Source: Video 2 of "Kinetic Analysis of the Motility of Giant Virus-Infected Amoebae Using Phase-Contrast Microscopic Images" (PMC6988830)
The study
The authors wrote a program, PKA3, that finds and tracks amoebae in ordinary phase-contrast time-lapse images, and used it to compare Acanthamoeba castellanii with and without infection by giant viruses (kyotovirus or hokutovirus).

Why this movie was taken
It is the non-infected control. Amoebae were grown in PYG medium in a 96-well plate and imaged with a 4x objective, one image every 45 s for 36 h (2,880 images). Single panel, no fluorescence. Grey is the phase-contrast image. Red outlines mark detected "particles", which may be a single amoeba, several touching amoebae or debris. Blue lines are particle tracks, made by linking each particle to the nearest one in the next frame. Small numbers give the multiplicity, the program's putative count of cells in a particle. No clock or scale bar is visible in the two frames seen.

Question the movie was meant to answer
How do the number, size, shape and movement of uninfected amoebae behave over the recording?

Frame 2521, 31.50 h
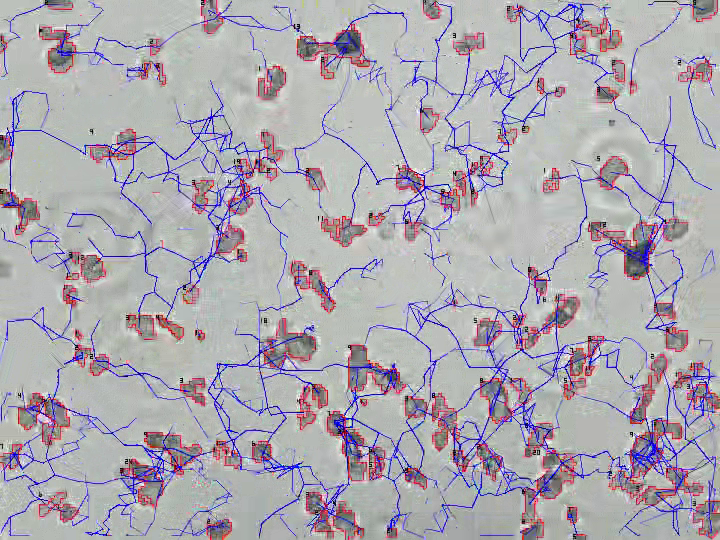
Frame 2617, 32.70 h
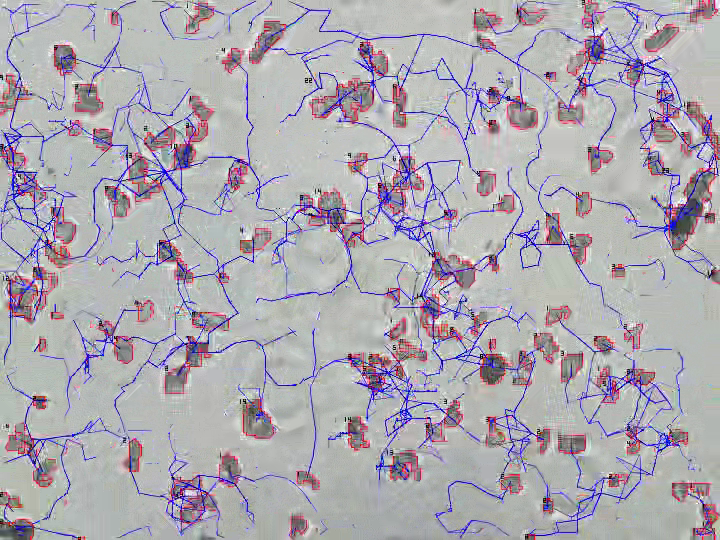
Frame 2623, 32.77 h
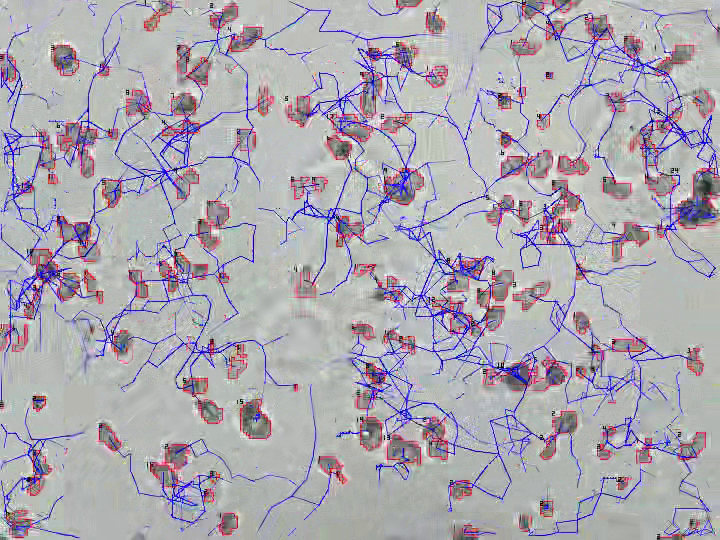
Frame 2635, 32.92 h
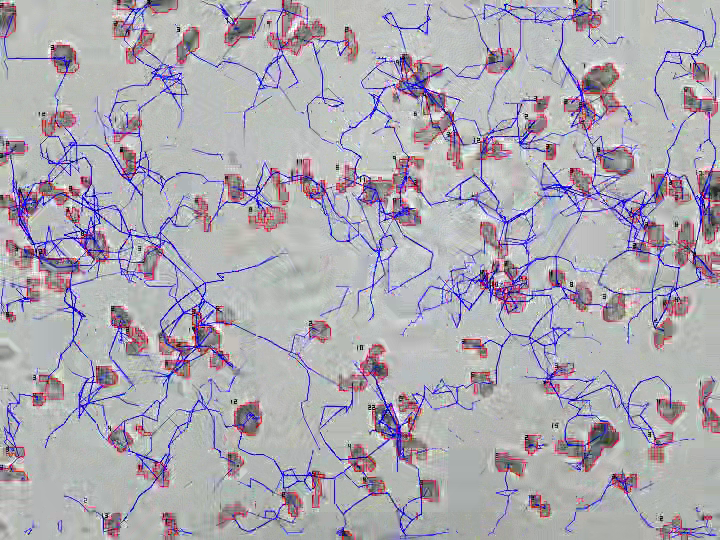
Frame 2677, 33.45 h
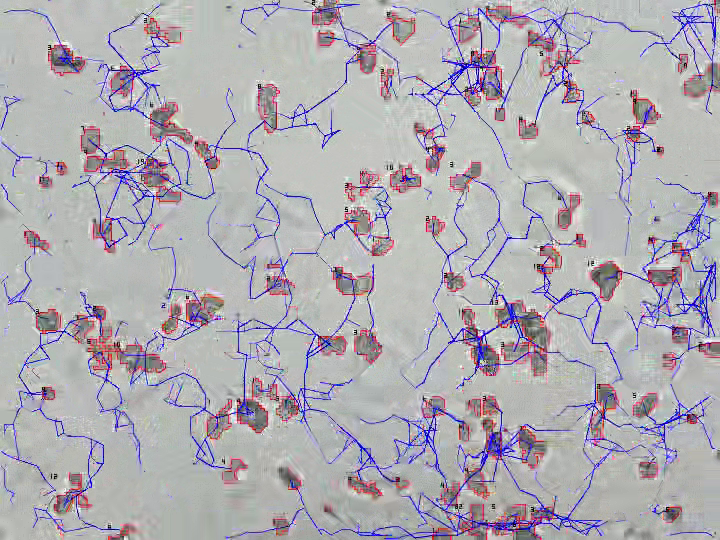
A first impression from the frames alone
A resting, multi-armed dark body elongates and resolves into two rounded bodies that move off together. A very dark body near the right edge looks triangular or lobed at 30.85-31.9 h and stays nearly in place. It is long at 32.7 h, and two rounded thick bodies lie there at 32.77 h. The pair then shifts outward in contact. This is the best candidate in the movie for one large cell tearing into two by traction, as multinucleate amoebae can do. No bridge, furrow or nuclei are resolved, and my notes favoured two touching bodies before their joint movement weakened that view.

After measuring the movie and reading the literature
Dark amoeba body meets another; no split
A large dark amoeba body that seemed to tear in two was more likely touched by a second thick body, one of which is seen crawling towards it about twenty minutes earlier.

Limits first. The movie has no overlay-free version, four frames in five could not be viewed, and tracks or outlines cover 29-87% of the body measured. Nuclei and bridges cannot be tested, and no other uninfected movie exists. This is one event.

Amoebae in a crowded dish bump, cling and part, and at 4x a clinging pair looks like one lobed cell. The question was whether a very dark body tore into two at about 32.7 h.

The dark body is real. From about 30.4 h it wanders within some tens of pixels. It measures about 870 px2 in six frames where it is nearly alone, against a median of 178 px2 for other objects. The elongated mass at 32.69 h and two thick bodies at 32.75-32.81 h are also real.

What comes before does not fit tearing well. In 3 of 3 sampled frames at 32.25-32.38 h another thick body of 430-510 px2 climbs toward the dark one, numbered 22 and then 23 or 33. One sampled frame later its place is empty, a lobe sits on the dark body's flank, and the joint number is 32, where the dark body read 4 at 32.25 h. At 32.56 h a large body stands at the right edge, and at 32.69 h one touches the dark body from that side. I infer that one of these is the upper 'daughter'; identity is lost inside the merged outline.

Sizes mostly agree. The lower body keeps more than half of the earlier mass in 3 of 3 frames, whichever dividing line is used: 0.62-0.93, 0.77-0.94 and 0.83-1.05. Joint darkness exceeds the single-body value in 4 of 4 frames, near the sum of dark body and newcomer.

Some measurements cut the other way. Joint darkness was as high in 4 of 31 earlier frames through passing contacts, so it is not decisive; it also fell at 32.62 h. At 32.75 h the upper body is darker than the newcomer had been, and at 32.56 h the tracking links the edge body to the cluster. An even split is contradicted; shedding of a small daughter is not excluded. Two lobes at 31.12-31.31 h suggest a cluster or passing contacts.

The source paper says that normal amoebae divide or adhere and behave as one particle, and its number rule adds on contact and shares on parting. None of its five figures shows this event. The claimed mechanism is published in this strain: multinucleate Neff cells divide by a stretchy cytokinesis after agitation (PMC7374626). The observation is partly confirmed, the interpretation is not supported, and nothing is shown to be new.

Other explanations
1. Traction-driven tearing of one large multinucleate cell. For: elongated mass at 32.69 h, joint drift, darker upper body at 2621, and the process is known in this strain (PMC7374626). Against: a newcomer is seen (3 of 3 frames), the lower body keeps more than half the mass (3 of 3), joint mass is not conserved (4 of 4), no bridge resolved. An even split is contradicted; budding of a small daughter is not excluded. About 5%.
2. A cluster of two or more thick cells throughout, loosening at 32.7 h with no newcomer in the final pair. For: two dark lobes at 31.12-31.31 h, paler seams at 2571-2581, and the edge body linked to the cluster at 2606. Against: the lower body alone accounts for most of the earlier isolated mass. About 9% as sole explanation; as a description of the dark body it is compatible with the best explanation.
3. Pure overlay or compression artefact. Overlay exaggerates arms and hides edges, but two thick bodies are plain at 2621-2626, the latter the least covered frame (29%). About 1%.

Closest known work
PMC6988830 (source, opened): same movie; says uninfected amoebae adhere and part as one particle. Same process, individual event not described. Nothing is left as new under the preferred explanation.
PMC7374626 (passages opened): A. castellanii Neff made multinucleate by agitation resolves by 'stretchy cytokinesis' with cytosolic bridges once adherent. It is the nearest paper to the claimed mechanism, same strain; it has visible nuclei and bridges, neither resolved here. Only occurrence in a static well would be left as new, and it is not shown.
PMC9806144 (passages opened): Acanthamoeba, ATCC 30010 among the strains, aggregates more on some contact lenses than on the no-lens control; different surface.
PMC12824319 (passages opened): giant multinucleate Dictyostelium and adhesion-dependent traction; different organism.
PMC6079502 (abstract only): Entamoeba giant cells by fusion in aggregates; different organism.

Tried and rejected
Overlay removal by nearest-pixel filling: usable for areas, too blocky for a furrow or bridge. Max-channel threshold: fragments under the tracks, replaced by the filled image. Rise in joint mass as a stand-alone test: rejected, because 4 of 31 earlier frames also reach that level through passing contacts. An earlier pair of dark bodies at 15.4-17.8 h stayed distinct while ordinary cells came and went; it shows such bodies elsewhere in the movie but does not test fission. S1 has no overlay but is infected, so it is no control.

